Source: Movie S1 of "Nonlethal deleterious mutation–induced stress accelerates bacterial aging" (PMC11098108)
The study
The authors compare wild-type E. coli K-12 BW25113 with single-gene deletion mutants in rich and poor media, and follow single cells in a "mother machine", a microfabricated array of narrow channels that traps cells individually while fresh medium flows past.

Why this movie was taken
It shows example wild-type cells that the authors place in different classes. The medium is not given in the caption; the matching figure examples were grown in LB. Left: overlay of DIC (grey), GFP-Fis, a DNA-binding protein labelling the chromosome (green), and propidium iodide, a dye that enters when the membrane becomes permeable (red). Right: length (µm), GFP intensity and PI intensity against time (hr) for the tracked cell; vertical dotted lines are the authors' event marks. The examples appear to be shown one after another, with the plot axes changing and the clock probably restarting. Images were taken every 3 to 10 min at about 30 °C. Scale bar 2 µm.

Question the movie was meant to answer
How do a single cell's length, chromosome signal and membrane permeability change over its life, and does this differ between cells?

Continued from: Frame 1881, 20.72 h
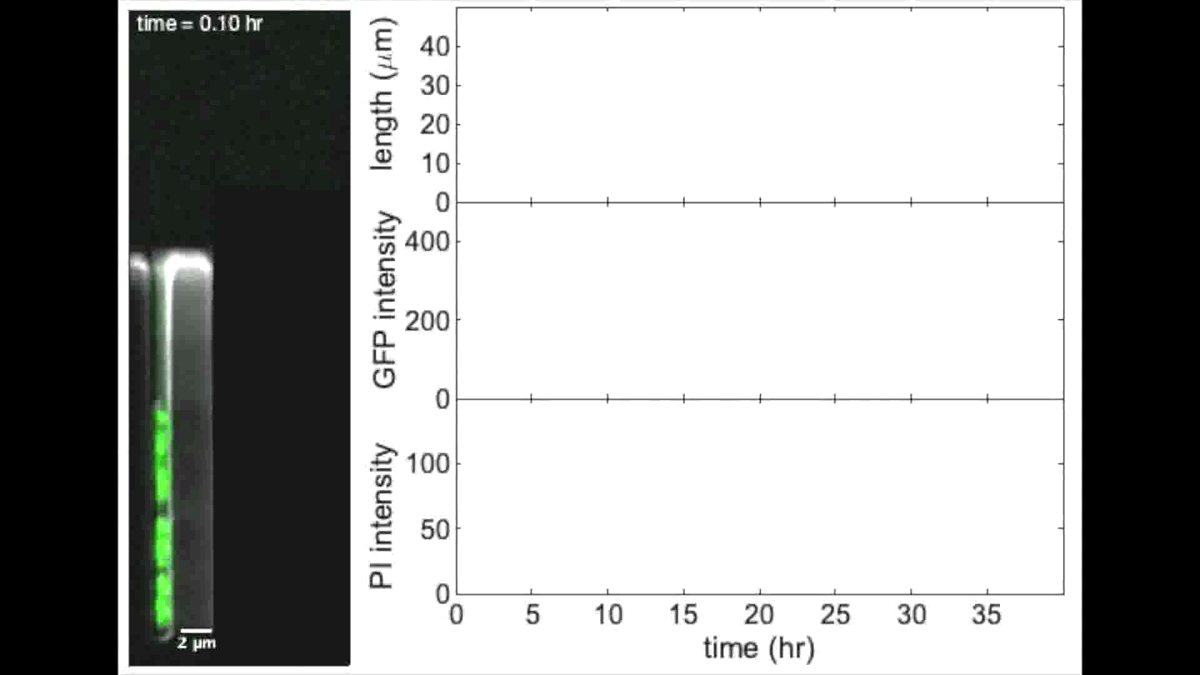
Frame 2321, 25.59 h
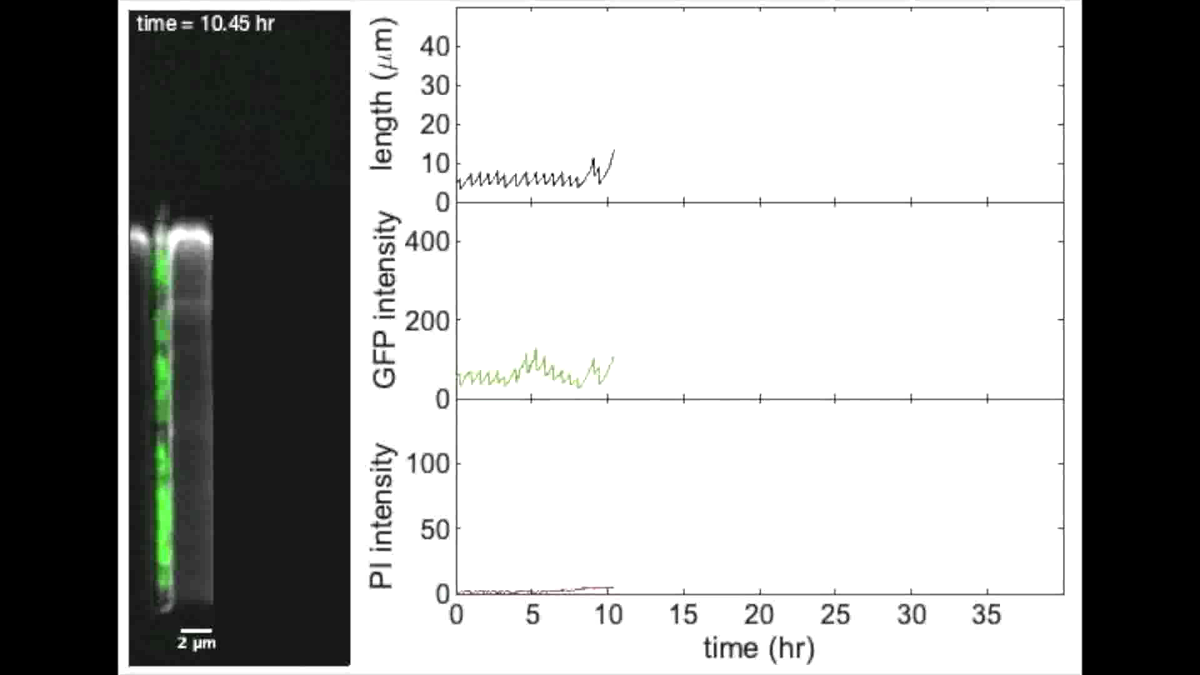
The third mother has gone from regular cycling to growing without dividing on time, with her envelope still apparently intact. For about 8 h she divided every 35–40 min between roughly 4 and 7.5 µm, and her lineage filled the previously empty outer channel. Near 9 h she reached 11 µm, divided back to about 5 µm, then grew to 13 µm by 10.45 h. That is a doubling time near 40 min, so biosynthesis continues and only division is delayed.

Her Fis signal now runs almost continuously for about 10 µm, so DNA has probably kept replicating while nucleoids separate poorly. Total GFP rises with length to about 105. DNA damage with an SOS division block could explain this, but both earlier mothers recovered from filaments. The GFP rise near 5 h came without lengthening and with bright neighbours, so it was probably not specific to her. PI creeps up to only about 5, too little to show leakage.

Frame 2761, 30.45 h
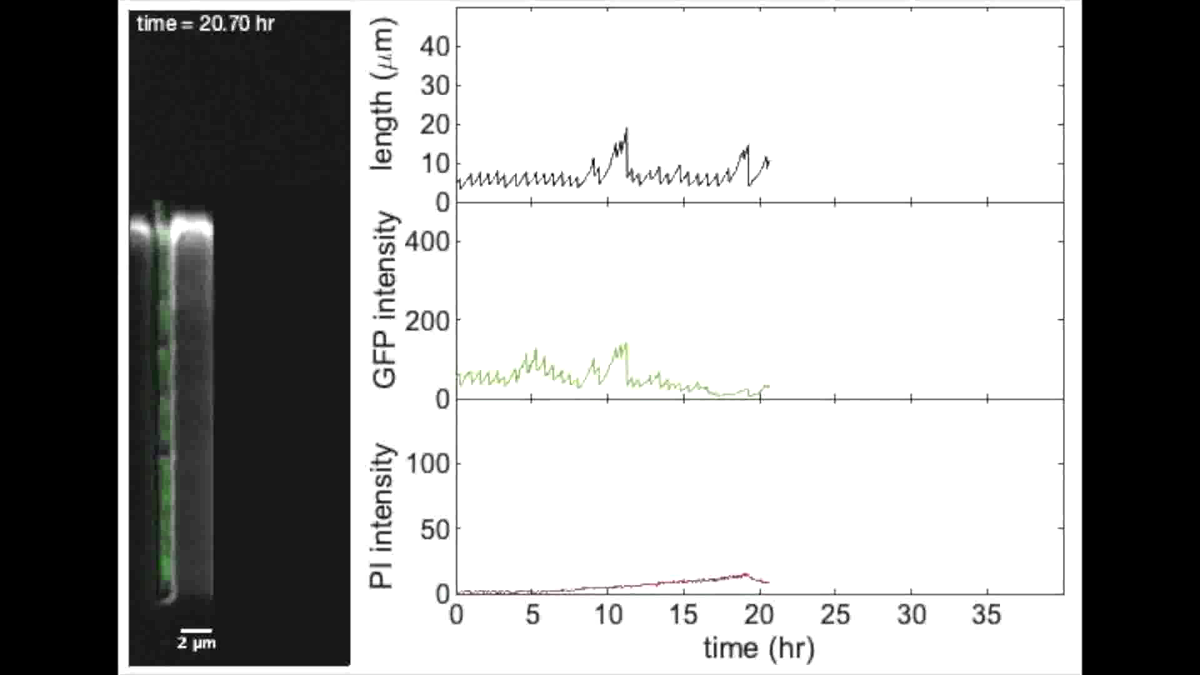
The third mother keeps her growth machinery and envelope working while her control of division becomes erratic. Her first filament reached about 19 µm, apparently shedding short pieces from its far end through off-centre divisions (tracking jumps could mimic this), then divided to about 6.5 µm near 11.2 h and to 5 µm soon after. She cycled fairly regularly until about 18 h, filamented to 14–15 µm, divided to about 4 µm, then lengthened again past 10 µm. She doubles every 40–50 min in these bouts, so septation lags behind elongation, and each recovery argues against a permanent block. Repeated DNA damage or stalled replication could cause this, but neither is visible here.

Her Fis signal fell to near 10 by 17–18 h, then partly returned to about 35, and her neighbours followed. The second mother's channel dimmed at similar clock times, and in both recordings the cell-free area beside the channel dimmed too, so focus or illumination drift is a better explanation than chromosome loss. PI crept to about 15 and eased to about 8 even as she elongated, so no lasting leak is evident.

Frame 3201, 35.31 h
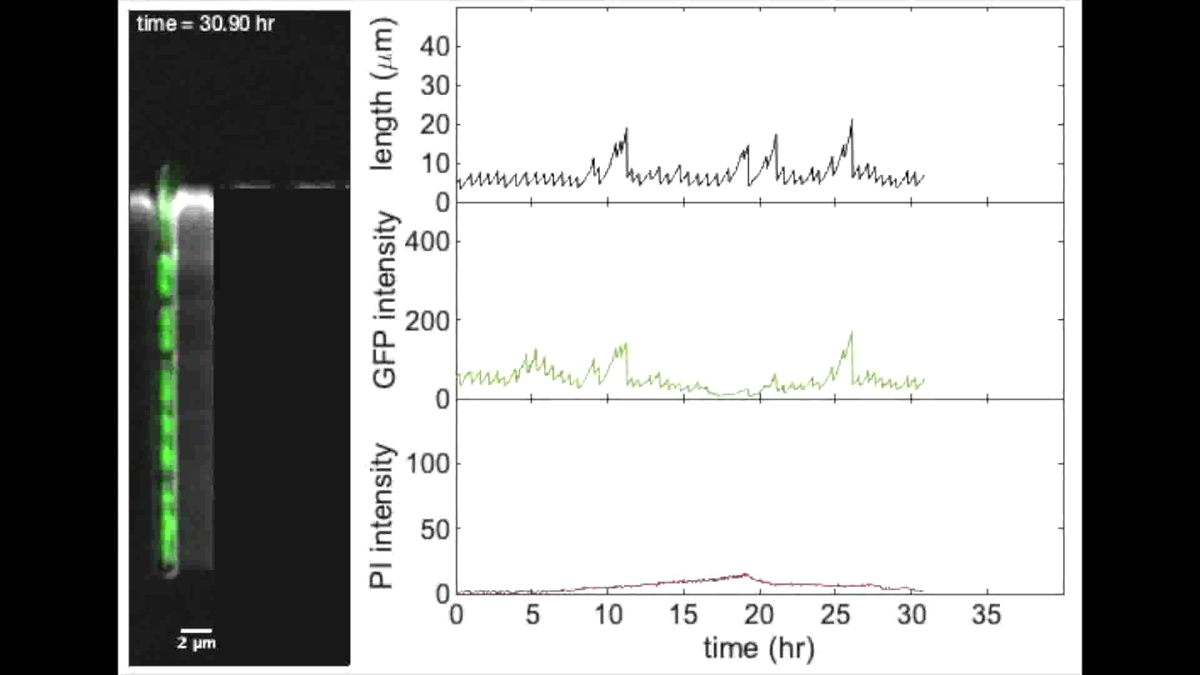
The third mother has recovered again, so her division delays remain reversible and have not yet become class I-style arrest. By the frame's clock, she reached about 17 µm near 21 h and about 21 µm near 26 h, each time dividing back to roughly 6 µm. She now cycles between about 4 and 8 µm, so her division machinery still works once a delay is released.

At the 26 h peak, total Fis was about 170, close to 8 units per µm; she now carries a similar amount per length. DNA content has therefore probably kept pace with growth and been shared out at division. Her Fis and her neighbours' are bright again in distinct nucleoids, further supporting drift rather than chromosome loss in the earlier dimming.

PI stays flat through the 21 µm filament, without division steps, then falls to about 2. The earlier creep was thus probably background rather than a leak, and her envelope still looks intact.

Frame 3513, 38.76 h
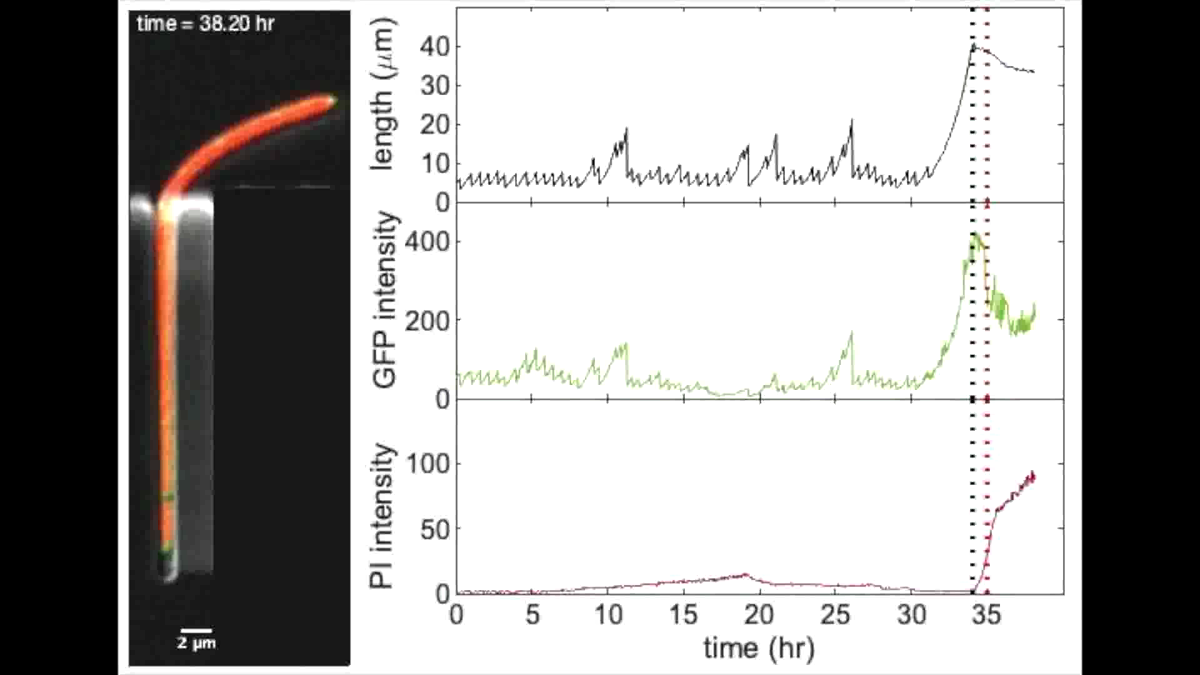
The third mother dies as one giant filament, losing growth and then her membrane barrier within about an hour. After her last division near 31 h by the frame's clock, she elongates without dividing to 40 µm, pushing the younger cells out and bending into the flow. Her doubling time lengthens from about 47 min to 65–80 min once she passes about 11 µm, although her recoverable filaments kept near 40 min at greater lengths. Fis rises past 400 and extends along most of her, so DNA probably kept replicating, with poor segregation and septation.

Growth stops abruptly near 34 h (first mark) with PI still low. As it stops, Fis draws into compact masses, opening a gap of about 4 µm near the closed pole. By about 34.9 h, as PI climbs, Fis has spread evenly along her while total GFP is still near 400, so it probably came off the DNA, or the nucleoids dispersed, before protein was lost. GFP then halves around the second mark, near 35 h, through leakage, degradation or quenching. PI passes 60 by about 35.6 h along nearly the whole filament, consistent with one shared cytoplasm, and she shrinks to about 34 µm, probably from lost turgor.

PI entry comes about 1 h after growth stops and 4 h after her last division, against 12–13 h after division in class I. That supports rapid collapse, but she dies enormous, not near cycling length as I first guessed. What triggered the failure, perhaps irreparable DNA damage or envelope stress, is not shown.

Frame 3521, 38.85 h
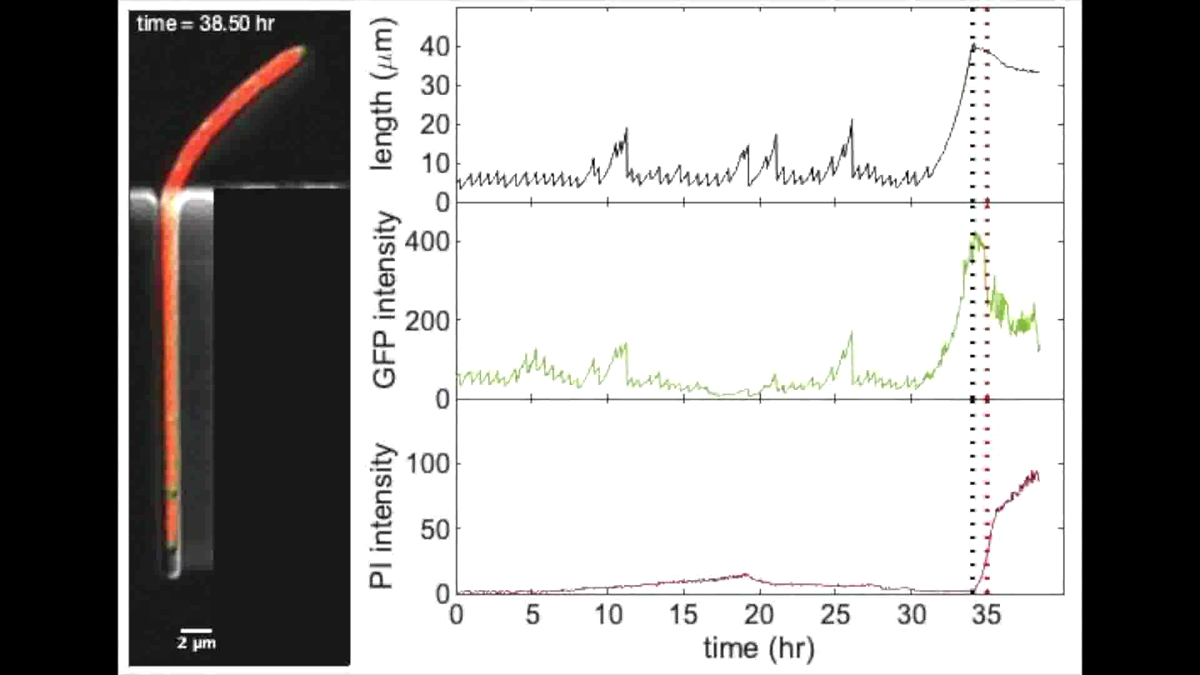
The third mother is already dead, and this last stretch shows no sign of resumed growth, division or membrane resealing. Over 0.3 h she stays near 33 µm and PI holds around 90, so the post-collapse shrinkage has nearly stopped and the dye may be approaching saturation. Her free end swings in the flow while the rest remains in the channel, which is passive movement. She bends without breaking or bursting, so her peptidoglycan wall probably still holds the rod together although the membrane barrier has failed.

Total GFP-Fis drops within about 0.15 h from above 200 to roughly 120–140. More protein may be leaking out or being degraded, but the signal was already erratic and the channel's appearance shifts too, so focus could explain the step. A narrow PI-poor gap persists a few micrometres from the closed pole. It could mark a partial septum or a region poor in nucleic acid, but the images cannot distinguish these.

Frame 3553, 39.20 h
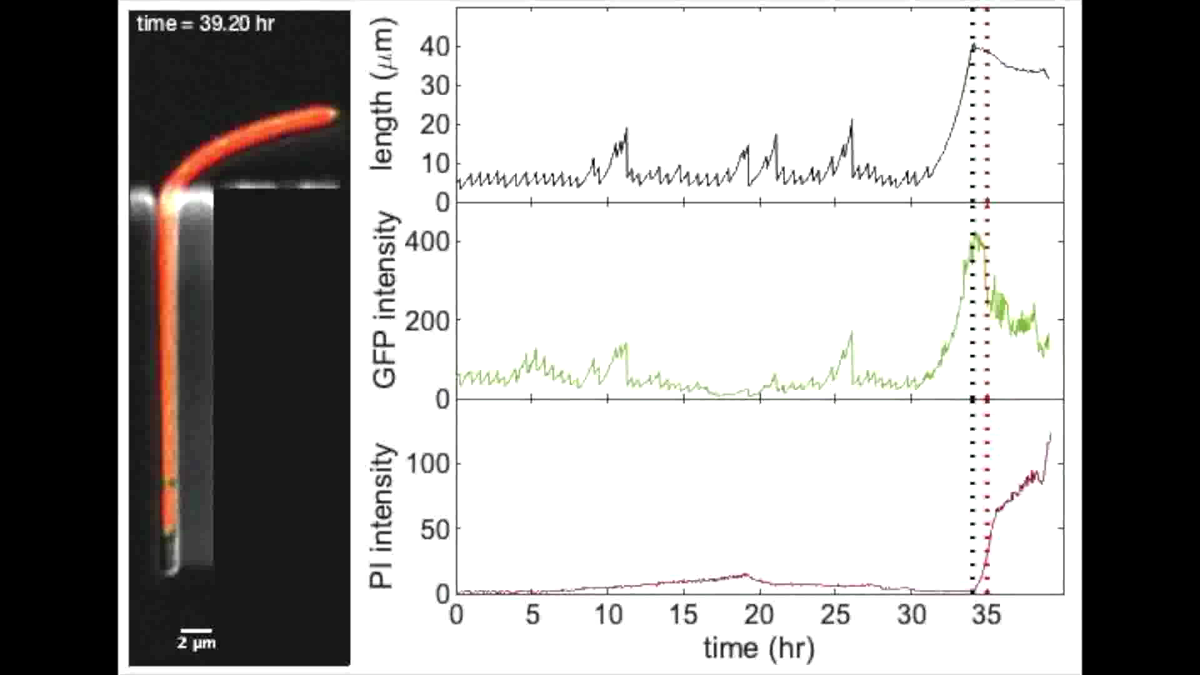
The third mother remains dead and is now probably being pulled passively from her channel, with no sign of renewed growth or division. Flow bends her free end further over, while the stained body and its PI-poor gap shift together by only about 0.5 µm toward the mouth, leaving a longer unstained stretch at the closed end. A turgid growing cell would be pushing outward by elongating; she instead shortens from about 34 to 32 µm, so some of the retreat could be further shrinkage. Her wall still holds the filament together under drag.

PI climbs from about 87 to above 120 within the last half hour or so, so my suggestion of dye saturation was premature. Further membrane breakdown or newly exposed nucleic acid could admit or bind more dye. However, GFP-Fis stops falling and partly rebounds, to roughly 145, at the same time, and a dead cell should not make new protein. A focus or position change probably contributes to both, which weakens protein leakage as the reason for the earlier GFP drop.

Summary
Each mother cell sits at the closed end of a channel, elongating, sharing Fis-labelled DNA between daughters and excluding PI until her membrane barrier fails. By each cell's own clock, all three mothers cycled for many hours and recovered from at least one filament before a final filament ended reproduction.

The first divided for the last time near 17.2 h, after Fis had withdrawn 2–3 µm from her old pole for about two hours, and left a small remnant almost without Fis. It stayed under about 3 µm and took up PI from about 29–30 h. The second last divided near 41 h but kept one Fis mass, which became compact around that division. She grew to nearly 8 µm, stopped, lost that mass soon after 50 h and became PI-permeable near 54 h. The third elongated from about 31 h to 40 µm with abundant Fis. As growth stopped near 34 h her Fis drew into compact masses, then spread evenly as PI rose within about an hour, and she shrank to 32–34 µm. Reproduction, growth, chromosome signal and membrane integrity can therefore fail separately, probably because different systems limit each.

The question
The movie answers this partly. It clearly shows how length, Fis and PI change in three individuals, and that their terminal sequences differ. The class I mothers stop dividing 12–13 h before PI entry, one nearly without Fis (frames 5.16 and 7.46 h) and one with Fis kept until shortly before permeabilization (17.54 and 20.37 h). The class II mother keeps growing as a Fis-rich filament, then stops and admits PI within about 1 h, some 4 h after her last division (38.76 h; traces in 39.20 h). One cell per class cannot show how common or distinct these routes are, or their cause. Fis dimming shared with neighbours and with the cell-free background, and drifting PI, limit absolute intensities.

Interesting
1. Both class I mothers excluded PI for similar times after their last division, despite different Fis content. Envelope endurance may depend on inherited energy or proteins rather than a retained chromosome. Confidence is low, with one cell each. Measure delays in many cells with a DNA stain and membrane-potential or ATP reporters.

2. The third mother's last filament slowed to doubling in 65–80 min from about 11 µm, whereas her earlier filaments kept near 40 min at greater lengths, so length alone does not explain the slowing. The class I mothers' last filaments still doubled in roughly 40–50 min, so it is not a general warning. Whether it marks irreversible damage is a guess. Compare many recovering and fatal filaments with SOS and FtsZ reporters, including *sulA* mutants.

3. Fis compacts as fast growth fails in the second and third mothers, but its fate differs. The second mother's mass faded within about two hours, before clear PI entry, so DNA or Fis may be degraded inside an intact envelope. The third's spread through the cell as PI entered, with total signal first unchanged. The order is fairly certain, the mechanisms are not, and GFP quenching is possible. Image a DNA dye, a second nucleoid protein and a pH sensor together, and test nuclease, protease and *recN* mutants.

